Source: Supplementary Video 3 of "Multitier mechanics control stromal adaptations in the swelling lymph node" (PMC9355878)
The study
The authors immunise mice so that the draining lymph nodes swell, and measure mechanical properties of the whole organ and of its fibroblast populations. One method is to cut tissue with a pulsed UV laser and film how it responds.

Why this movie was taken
It is an example of a laser cut in the network of T-zone reticular cells (TRCs), the fibroblasts of the T-cell zone. An inguinal lymph node was surgically exposed in a living, anaesthetised FRC-mGFP mouse (Ccl19-Cre mTmG) and kept at 37 °C. Grey signal is membrane GFP in fibroblastic reticular cells, including TRCs; lymphocytes are not labelled in this channel. Spinning-disc microscope, 40x water objective, 200 ms exposures. TRC cuts were 10 µm long, in three z planes 1 µm apart, below the capsule between follicles. A clock in seconds is printed top left. The file opens with a title card and the sequence is repeated three times. No scale bar is visible; whether the mouse was immunised is not stated.

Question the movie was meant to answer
When a TRC strand is cut, does the network around the cut move, and if so where, in which direction, how far away and for how long?

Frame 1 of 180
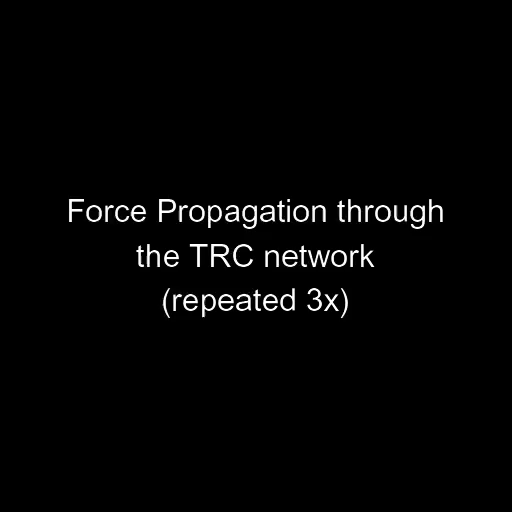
T-zone reticular cells are fibroblasts that join end to end into a three-dimensional meshwork through the T-cell zone of the lymph node. From other work, they wrap a core of collagen-rich matrix fibres, the conduits that carry small lymph-borne molecules, and they secrete CCL19 and CCL21, while T cells and dendritic cells crawl along and between their strands. They also contain actomyosin and adhere to matrix and to one another, so the network could bear load: the reticular cells would pull on their neighbours while packed lymphocytes push outward from the gaps. When a node swells, the mesh must stretch without losing its connections.

The laser cut tests whether that load is present. If a strand is under tension, cutting it should let the severed ends and attached neighbours recoil away from the cut; how far the movement spreads would show how well strands are coupled, and its time course would reflect the balance of elasticity and viscous drag. Recoil alone cannot separate active contraction from passive stretch by the packed lymphocytes.

The tissue's state cannot be judged yet: this frame is only a title card, with no membrane-GFP network visible. Its words "force propagation" state the authors' interpretation, which the coming frames must support.

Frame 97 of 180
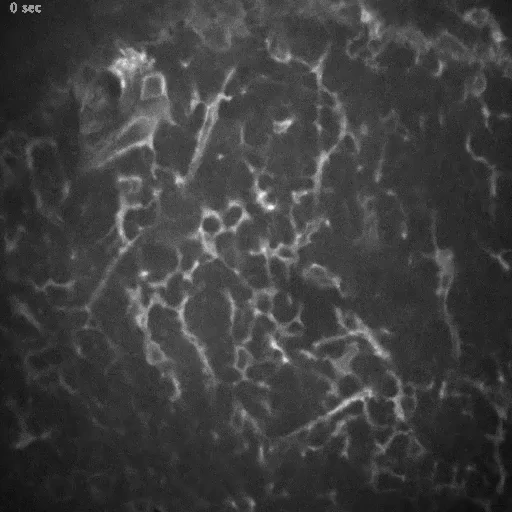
The T-zone reticular cells now appear as a connected mesh, the reference layout for judging the cut. Membrane GFP outlines cell bodies and thin processes that meet at branch points and close into loops. The unlabelled gaps are probably filled with lymphocytes: the smallest loops could each hold one or a few cells, while wider gaps would hold many. Many strands seem to stop abruptly, but a thin optical section through a three-dimensional network would produce such ends, so they are not evidence of breaks.

Some strands run nearly straight while others bow around the gaps. That fits a mix of tension along the strands and sideways pressure from packed cells, but shape alone cannot show load. The broad, sheet-like and tubular GFP-positive structures beside the mesh may be reticular cells ensheathing vessels, or GFP-positive lymphatic endothelial cells, which this mouse line also labels sparsely.

The clock reads 0 s, but this may not be the uncut state. One gap in the mesh, between a ring-and-loop cluster and a strand opposite, is already darker than most gaps in the bright centre. In a companion cut of this network, the pulse darkened the tissue around the cut at once. The laser may therefore have fired just before this frame, or the gap may simply contain little GFP. Movement of branch points relative to this layout will be the test.

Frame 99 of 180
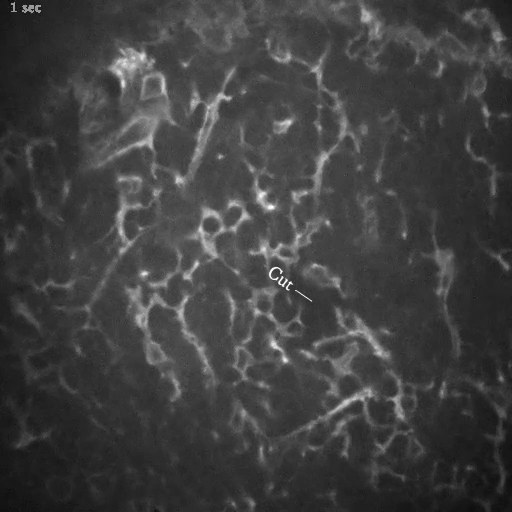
The T-zone reticular network shows no movement over this first second. The paired small loops, the ring-and-loop cluster beside the marked site and the elongated GFP-positive cell on its other side hold position to about 0.1 µm, taking the marked line as 10 µm. In a companion cut of this network, the pulse gave a hazy frame, then erased the strand and darkened its surroundings within one frame or so. Nothing like that happens here while the marker appears, and the gap at the site was already dark at 0 s. The laser has therefore probably fired just before the sequence starts, although a weak pulse would leave less trace. Stillness in this second does not show that tension is absent.

The marked line lies mostly in a GFP-poor gap between these cells, so the target may be a faint process, one already lost, or one in a neighbouring plane. Two thin processes descend from the branched cell toward the site; the one nearer the elongated cell points at the near end of the line and is the likeliest visible target, now partly under the label. The smallest loops are roughly 10 µm across including their walls, which leaves room for one or a few lymphocytes. The cells flanking the line are now the ones to watch for separation.

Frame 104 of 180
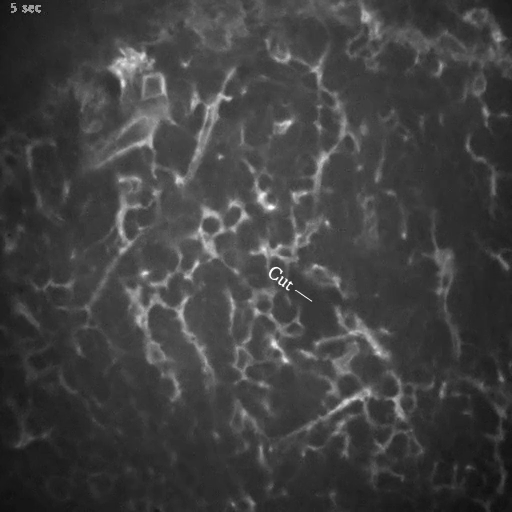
The T-zone reticular network gives almost no spring-back from 1 to 5 s. The oval loop beside the ring shifts its gap-facing wall by only about 0.2 µm, near the limit of detection, and the paired loops, the ring and the strand across the gap hold position. The gap between that wall and the strand opposite stays about 17.5 µm wide.

The small internal loop of the branched cell above the site narrows a little, and the elongated cell loses its diffuse filling so that its rim stands out. These changes share no direction, so strands tilting slightly through focus, perhaps with breathing or pulse, explain them at least as well as released load.

If the laser fired near the start, any fast recoil was over before recording, too small to see, or out of plane. A slow release is still possible: in a companion cut of this network, the node beside the severed strand barely moved in the first seconds. Reported initial recoil of the resting network averages 0.42 µm per second [PMC9355877], so a typical fast recoil in this plane would have been visible within these four seconds.

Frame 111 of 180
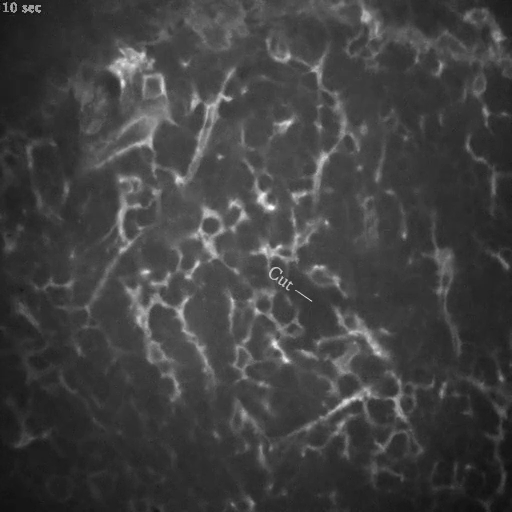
The oval loop beside the ring begins to draw back from the marked site. Between 5 and 10 s its gap-facing wall moves about 0.65 µm away from the line, toward the ring, while the ring stays put, so the loop narrows. The strand across the gap holds its place, and the gap widens by about 0.5 µm. A shift on one side of the line, directed away from it, is what release of a loaded strand would produce. At about 0.1 µm per second it is slow, as expected if viscous drag from packed lymphocytes and matrix resists it.

Focus is also changing. The elongated cell now shows a closed rim around a dark centre, although its position hardly changes, and the second of the paired loops narrows slightly while its round neighbour keeps its shape. An unlabelled lymphocyte moving inside a loop could also deform it: T cells elsewhere exceed 10 µm per minute on average [PMC4865483], nearly 1 µm in five seconds. The oval loop's wall therefore fits recoil but is not yet proof of it. The label is fading, and no hazy or darkened frame suggests a second pulse.

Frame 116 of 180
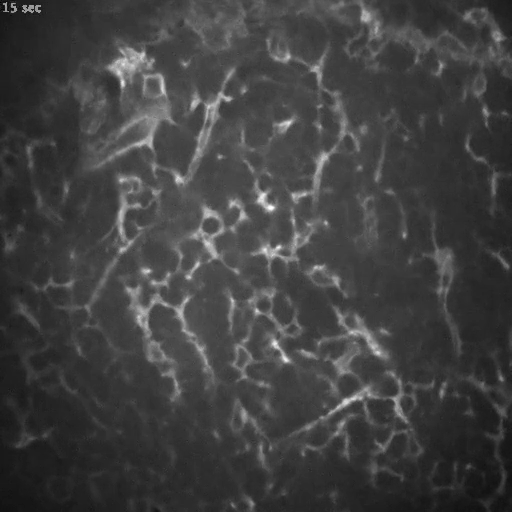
The oval loop continues to retract from the marked site between 10 and 15 s. Its gap-facing wall moves another 0.5 µm toward the ring, and the small triangular loop joined below it moves the same way, so the two behave as one attached unit. The strand across the gap shifts slightly the other way, and the gap widens by nearly 0.7 µm. The paired loops and the ring do not follow by an amount that stands out. Release of tension in a strand that once pulled on the oval loop would explain this, with the ring end acting as its anchor.

With the label gone, the processes descending from the branched cell are visible again. The one nearer the ring still reaches down toward it. The second, which pointed at the near end of the line at 0 s, is now fainter and stops several micrometres short of it, so it may be the severed strand. A process leaving the focal plane would also look shorter, and outlines elsewhere sharpen and fade too, so the break is probable at most.

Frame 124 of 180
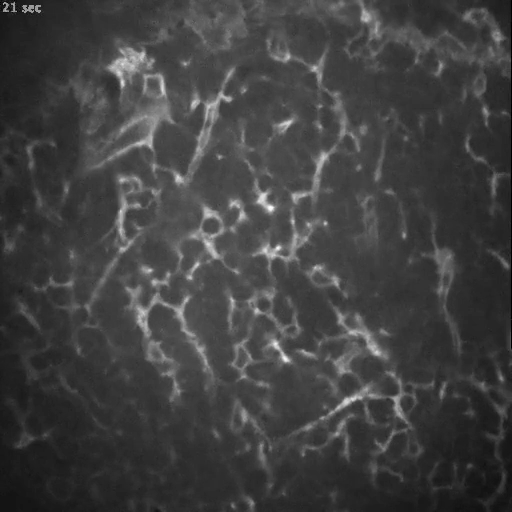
The oval loop's retraction slows and nearly stops between 15 and 21 s. Its gap-facing wall moves only about 0.3 µm more, roughly half of what it covered in each of the two preceding five-second spans, and the gap gains about 0.5 µm. The ring, the first paired loop and the strand across the gap hold position. Slowing toward a new resting position is what a viscoelastic mesh would do as stored tension is used up, although a cell that stops drifting through focus could look similar.

The loop's gap-facing wall does not fade: it thickens and becomes more continuous as it settles, so it shows no sign of membrane damage. The upper edge of the ring breaks into separate bright points, which is more likely a change of focus. A dark sliver at the field edge suggests the frames have been realigned, which could hide whole-tissue drift but not the separation of neighbouring parts.

No later pulse occurs in these 21 s. The movement fits a cut made at or before the first seconds, followed by slow, local release mainly on one side of the line.

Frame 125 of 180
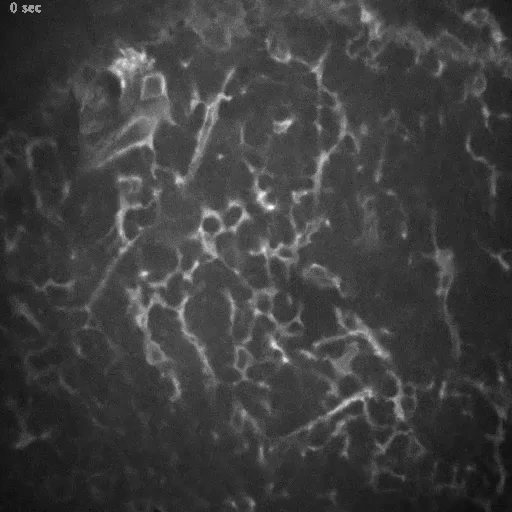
The tissue has not sprung back here: the clock returns to 0 s because the recording repeats, so this pair compares the T-zone reticular network at the start with its state about 20 s later. The oval loop below the marked line has narrowed from about 12 to 10.5 µm as its gap-facing wall and the triangular loop joined to it moved almost 2 µm away from the cut. The gap from that wall to the strand opposite has widened from about 17.5 to 19 µm. The opposite strand and the ring moved about 0.4 µm or less, so the release is one-sided and close to the cut.

The second process descending from the branched cell is clearer at 0 s and reaches nearer the line; by 21 s its lower end is lost. It could be the cut strand, or it could have left the plane.

Other outlines change too: the second paired loop opens on one side, and the process below the paired loops fades in its outer stretch. These show that depth shifts contribute. The first frame may itself follow the pulse, so it need not show the mesh before any release.

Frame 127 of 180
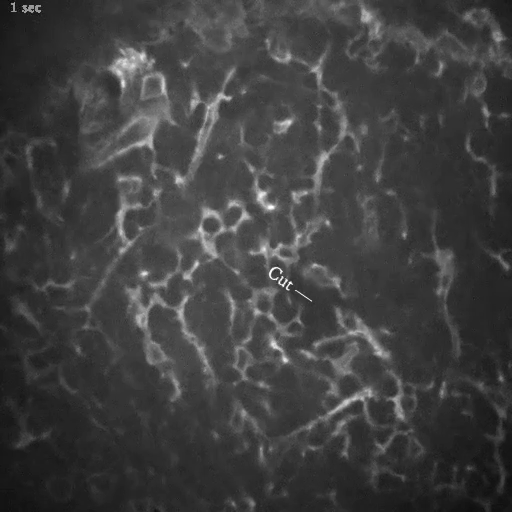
The T-zone reticular network releases no visible tension in the first second of the replay. The oval loop, the ring, the branched cell and the cell across the gap keep their places to about 0.1 µm, and the gap at the line stays the same width. The process that runs from the stem below the paired loops toward the ring also keeps its full length and brightness. The retraction seen later in the first pass therefore does not begin with a jump here.

A delayed start does not rule out a cut. Fast recoil may have happened before the first frame, since the site is already dark; or the load may have passed into drag from packed lymphocytes and matrix and been released slowly. The label now hides most of the branched cell's descending processes, including the one pointing at the near end of the line, so a break there could not be followed directly. As a replay, this adds no independent test.

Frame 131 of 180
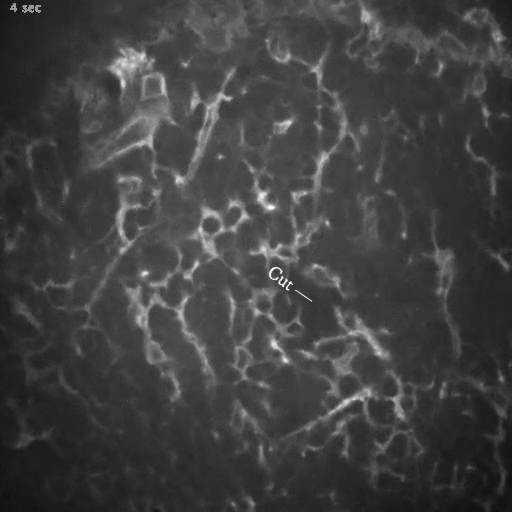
The T-zone reticular network still releases no clear in-plane tension between 1 and 4 s. The oval loop's gap-facing wall, the ring, the paired loops and the cells either side of the line keep their spacing to within about 0.1 to 0.2 µm, so the retraction seen in the first pass has yet to start.

The small loop within the branched cell becomes flatter, while its attachments do not shift visibly. This could be an early slackening near the cut, or the cell tilting slightly in focus. The process below the paired loops stays continuous, which gives no sign that it was cut.

A lag of several seconds is longer than a simple elastic spring-back would need. It suggests that any quick release came before the recording began, or that neighbouring strands, matrix and packed lymphocytes held the loop at first. These seconds alone do not show force propagation.

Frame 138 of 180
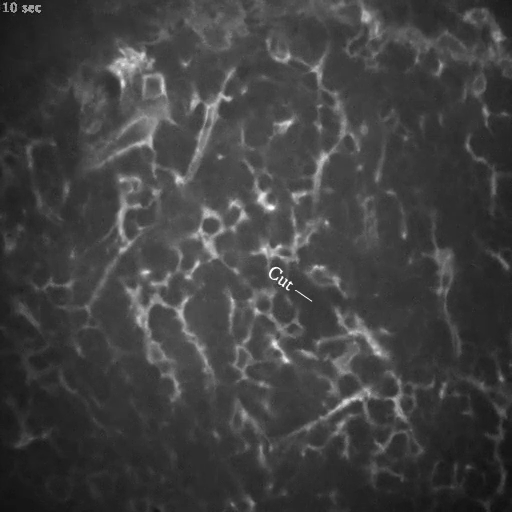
The oval loop starts its slow retraction in this interval. Between 4 and 10 s its gap-facing wall moves about 0.8 µm away from the line and toward the ring, and the gap to the strand opposite widens by about 0.5 µm. The ring end of the loop stays anchored, so the loop is narrowing and not simply drifting. A delayed creep of this kind fits stored tension released against viscous drag from matrix and packed lymphocytes.

The movement is local: the stem below the paired loops, the ring and the strand opposite stay within the background wobble. The elongated cell gains a sharper rim and the second paired loop narrows without a shared direction, so strands are also tilting through the focal plane, and tilting could add to the oval loop's apparent shift. A lymphocyte leaving the loop could also let it collapse. As a replay, this adds no independent test.

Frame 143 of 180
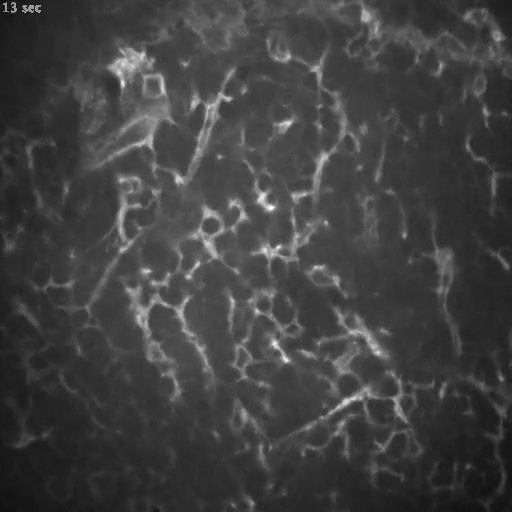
The oval loop keeps retracting between 10 and 13 s. Its gap-facing wall moves another 0.35 µm toward the ring and the gap at the site widens by about 0.7 µm, because the strand opposite now yields slightly the other way. Separation of the two sides across the marked line is the direction expected when a strand between them has lost its load, and it is among the quickest widening in the sequence. The paired loops and the ring hold their spacing.

With the label gone, the process descending from the branched cell nearest the ring is as clear as at 0 s. The second process, which had pointed at the near end of the line, is fainter and shorter than at 0 s. It is therefore the best visible candidate for the cut strand, although the label hid when it changed and a shift in depth could shorten it too. The process below the paired loops dims in its outer stretch while its stem stays put, which probably is such a shift. As a replay, this interval adds no independent evidence.

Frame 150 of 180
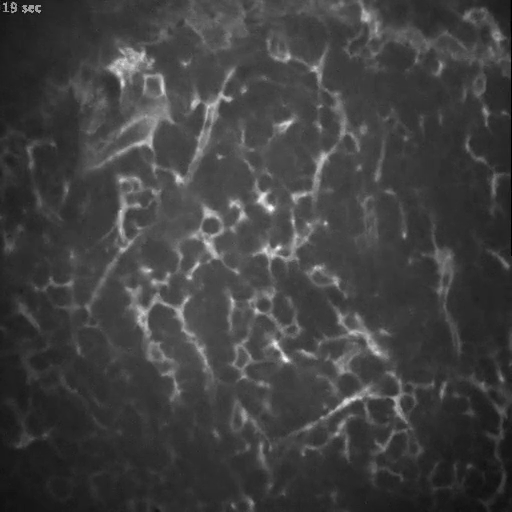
The oval loop's retraction slows from 13 to 19 s: its gap-facing wall moves about 0.4 µm in six seconds and the gap widens by about 0.5 µm. The triangular loop joined to it moves with it, while the ring, the first paired loop and its stem stay in place. The movement is therefore still local and still directed away from the line, and it is approaching a limit.

The branched cell changes more slowly. Its small internal loop narrows almost to closure and its brightness shifts toward that loop, yet the cell body moves by less than about 0.3 µm. It is folding or tilting, not travelling across the gap. The second paired loop becomes less closed on one side. Such mixed changes fit strands moving through focus; slackening close to the cut could add to the branched cell's change. Crawling lymphocytes could deform the finest loops, but they are unlabelled.

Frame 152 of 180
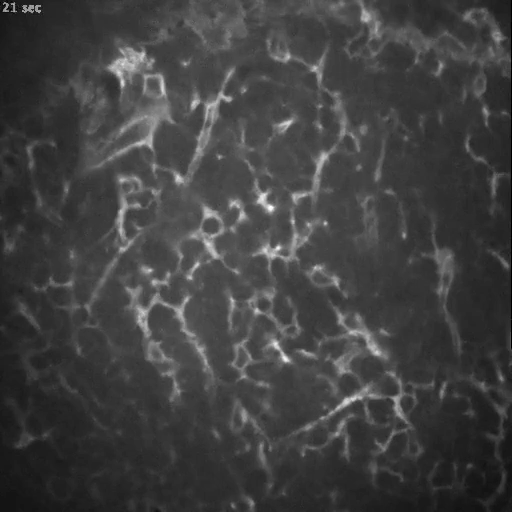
The T-zone reticular network has nearly settled at the end of the recording. Between 19 and 21 s the oval loop's gap-facing wall and the strand opposite change by less than 0.1 µm, so the slow widening of the gap has almost stopped. The strands and the long tube-like cell farther from the site also hold position, so no late wave of movement reaches them.

The open loop above the bright cell keeps the same shape through these two seconds, as does the branched cell with its internal loop closed. Nothing springs back toward its starting position, so the loop's displacement is lasting on this time scale. That fits a mesh that has relaxed to a new balance around a lost connection, with the remaining strands, matrix and packed lymphocytes carrying the load. A depth shift that has come to rest would also leave a stable image, so the plateau alone does not prove a mechanical cause.

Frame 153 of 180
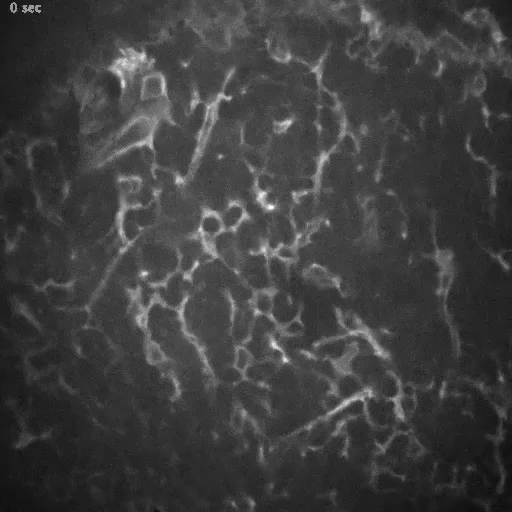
The T-zone reticular network has not recovered here: the clock returns to 0 s as the replay restarts, so this pair again sets the first state against the one about 20 s later. Read forward in time, the oval loop and its triangular neighbour end almost 2 µm farther from the cut, among the largest shifts in the mesh. Typical shifts fall to about 0.5 µm within 15 to 25 µm of the line and stay at 0.4 to 0.6 µm across the rest of the mesh. The outward movement is thus confined to about 15 µm; from 25 to 55 µm the average is a slight drift toward the cut, only about 0.25 µm, too weak to separate from depth change.

The branched cell changes shape without travelling: its internal loop closes, brightness gathers beside it, and the curved strand above looks straighter, while its body moves less than 0.5 µm. Redistributed tension could straighten a strand, but so could a different stretch of it coming into focus. The second paired loop opens on one side, and a dark rounded space in the distant sheet-like structure becomes hazy, which favours some depth change across the tissue. As a repeat, it adds no second cut.

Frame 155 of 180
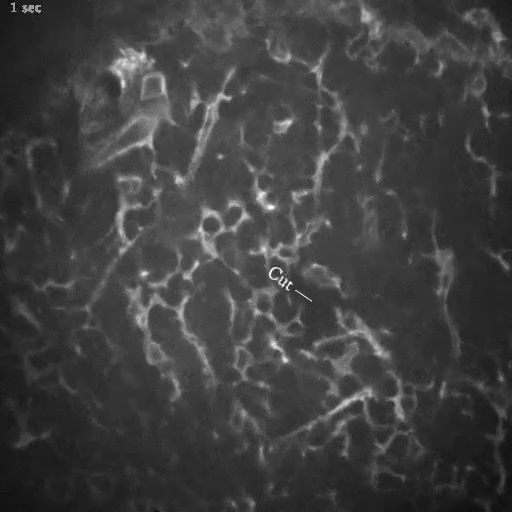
The T-zone reticular network again shows no fast release in the first second. The paired loops, the ring, the elongated cell, the oval loop and the visible part of the branched cell hold their places, and the gap across the line does not widen. The movements that end with the oval loop retracted and the branched cell's internal loop closed must therefore build up later, which argues against immediate elastic recoil within the recording and leaves room for slow relaxation or a change of focus.

The oval loop is already incomplete on the side facing the site at 0 s. That cannot be taken as the uncut state, because the gap there is already dark and the pulse may have preceded the first frame; the opening could be an out-of-plane wall or part of the damage.

The process below the paired loops keeps its outer stretch. The label covers most of the processes descending from the branched cell, so a break there could be hidden. As another replay, this adds no independent test.

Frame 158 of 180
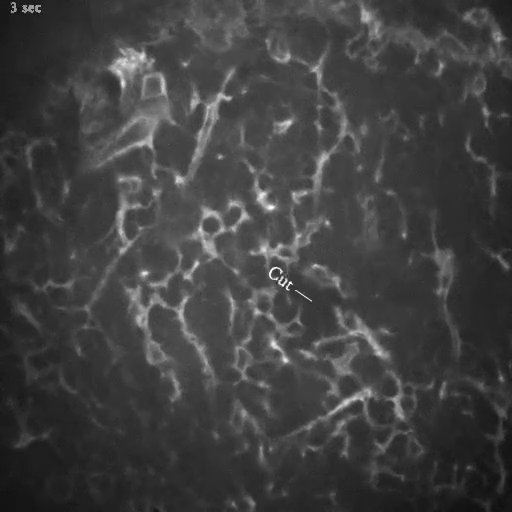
The T-zone reticular network stays mechanically quiet between 1 and 3 s. The ring, the paired loops, the branched cell's body and the elongated cell across the gap hold their spacing, and the gap at the marked line changes by only about 0.1 µm. In other tissues, a severed strand under tension usually recoils fastest in the first seconds, so any quick in-plane release here is too small to see or came before the sequence began.

The branched cell keeps its small internal loop, but the opening is already narrower than at 1 s, so its slow change of shape has begun before the oval loop moves. The process below the paired loops stays faint toward the ring and its stem stays put, with no sign of breaking.

Branching and packed lymphocytes could spread the load so that each neighbour moves very little at first. In the companion cut of this network, the node beside the severed strand also kept its place for the first seconds and shifted later, so quiet here does not mean a slack or missed target. As a third pass, this adds no independent test.

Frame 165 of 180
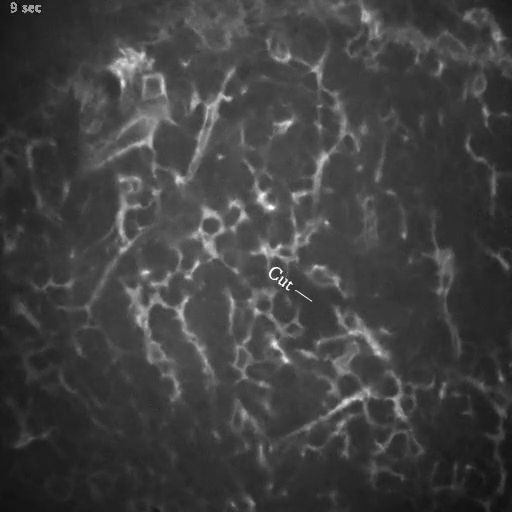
The oval loop beside the ring begins to retract from the marked site between 3 and 9 s. Its gap-facing wall moves about 0.65 µm toward the ring, most of it after 5 s, and the gap widens by about 0.35 µm, while the ring, the stem and the first paired loop hold position. A loop that narrows from the cut side while its far end stays anchored fits tension lost on that side, released slowly against matrix and packed lymphocytes.

The branched cell above the site changes less in these seconds. Its internal loop had already narrowed by 3 s and stays a clear slit to 9 s, so it is not closing steadily with the oval loop. The second paired loop narrows, and the elongated cell and a small loop beside the ring gain clearer outlines. These mixed changes fit tissue moving through focus, which could contribute to the oval loop's shift as well, but they do not share its direction. No severed strand can be followed, because the label covers most of the descending processes.

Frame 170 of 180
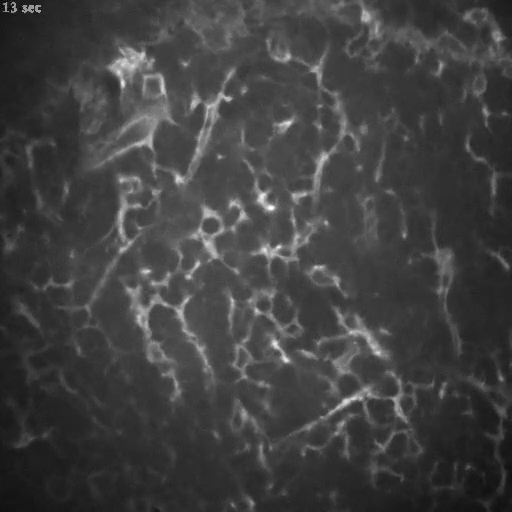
The oval loop draws farther from the marked site between 9 and 13 s: its gap-facing wall moves about 0.4 µm toward the ring, the strand opposite shifts slightly the other way, and the gap widens by about 0.65 µm. The branched cell's internal loop, steady before, narrows again by about a third without closing. Both changes lie next to the cut, so slow slackening of nearby membrane is possible, but a cell tilting to a new level of focus could also close a small loop.

As the label clears, two short processes are visible below the branched cell. The one toward the ring keeps the reach it had at 0 s. The other, aimed at the near end of the line, has lost much of its lower stretch. I cannot tell a cut end from a strand leaving the plane, and the label hid when it changed. The paired loops, ring and elongated cell hold their spacing, so movement has not visibly spread beyond the oval loop and its close attachments. As a replay, this adds no independent test.

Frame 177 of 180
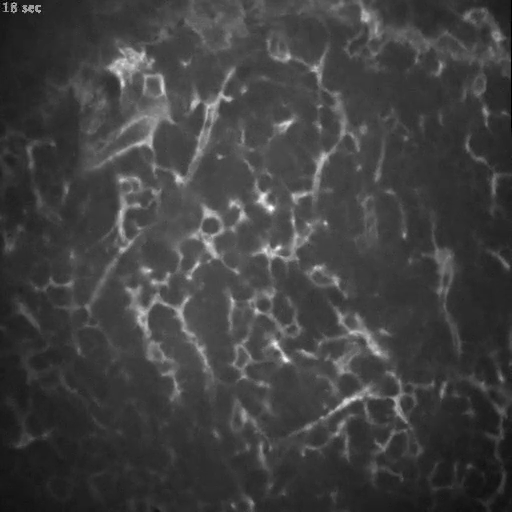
The oval loop is still settling away from the marked site between 13 and 18 s, but more slowly: its gap-facing wall moves about 0.4 µm and the gap widens by about 0.6 µm. The first paired loop, its stem and the ring hold their spacing. The branched cell changes most in this interval, because its internal loop narrows from a slit almost to closure while the cell body stays in place.

The two processes descending from the branched cell do not shorten further, so no severed end is seen retracting here; whatever shortened the one aimed at the line happened earlier, or it left the plane. A cut end held by matrix or packed lymphocytes would also stay put.

The oval loop's movement has kept one direction and is slowing, which favours local relaxation, whereas the branched cell's closing loop has no matching displacement and could be a change of focus. Neither is seen to pull on more distant strands. As a replay, this adds no independent test.

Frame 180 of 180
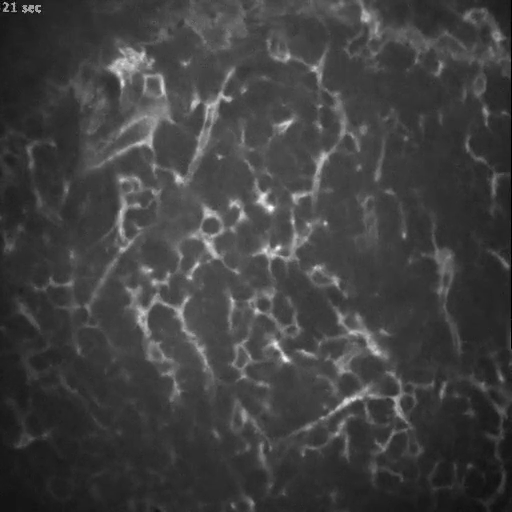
The T-zone reticular network ends the recording nearly at rest. From 18 to 21 s the oval loop's gap-facing wall moves only 0.1 to 0.2 µm, and the paired loops, the ring, the branched cell and the elongated cell across the gap hold their positions, as does the distant tube-like cell. The oval loop does not return to its starting shape and the branched cell's internal loop stays closed, so both changes have levelled off within this 21 s window.

Direction matters too. The oval loop and the triangular loop beside it ended almost 2 µm farther from the line, as expected if the lost strand had pulled them toward the gap. The branched and elongated cells on the other sides did not recoil by a matching amount, so the release is unequal: they may be better anchored, or the strand may have run mainly toward the oval loop. The slow course, over about 5 to 18 s, fits a damped mesh packed with lymphocytes.

This movie therefore supports a local response to the cut, within about 15 µm. It does not clearly show force spreading through the wider network, and one recording with focus changing at the same time cannot prove that the cut caused the movement.

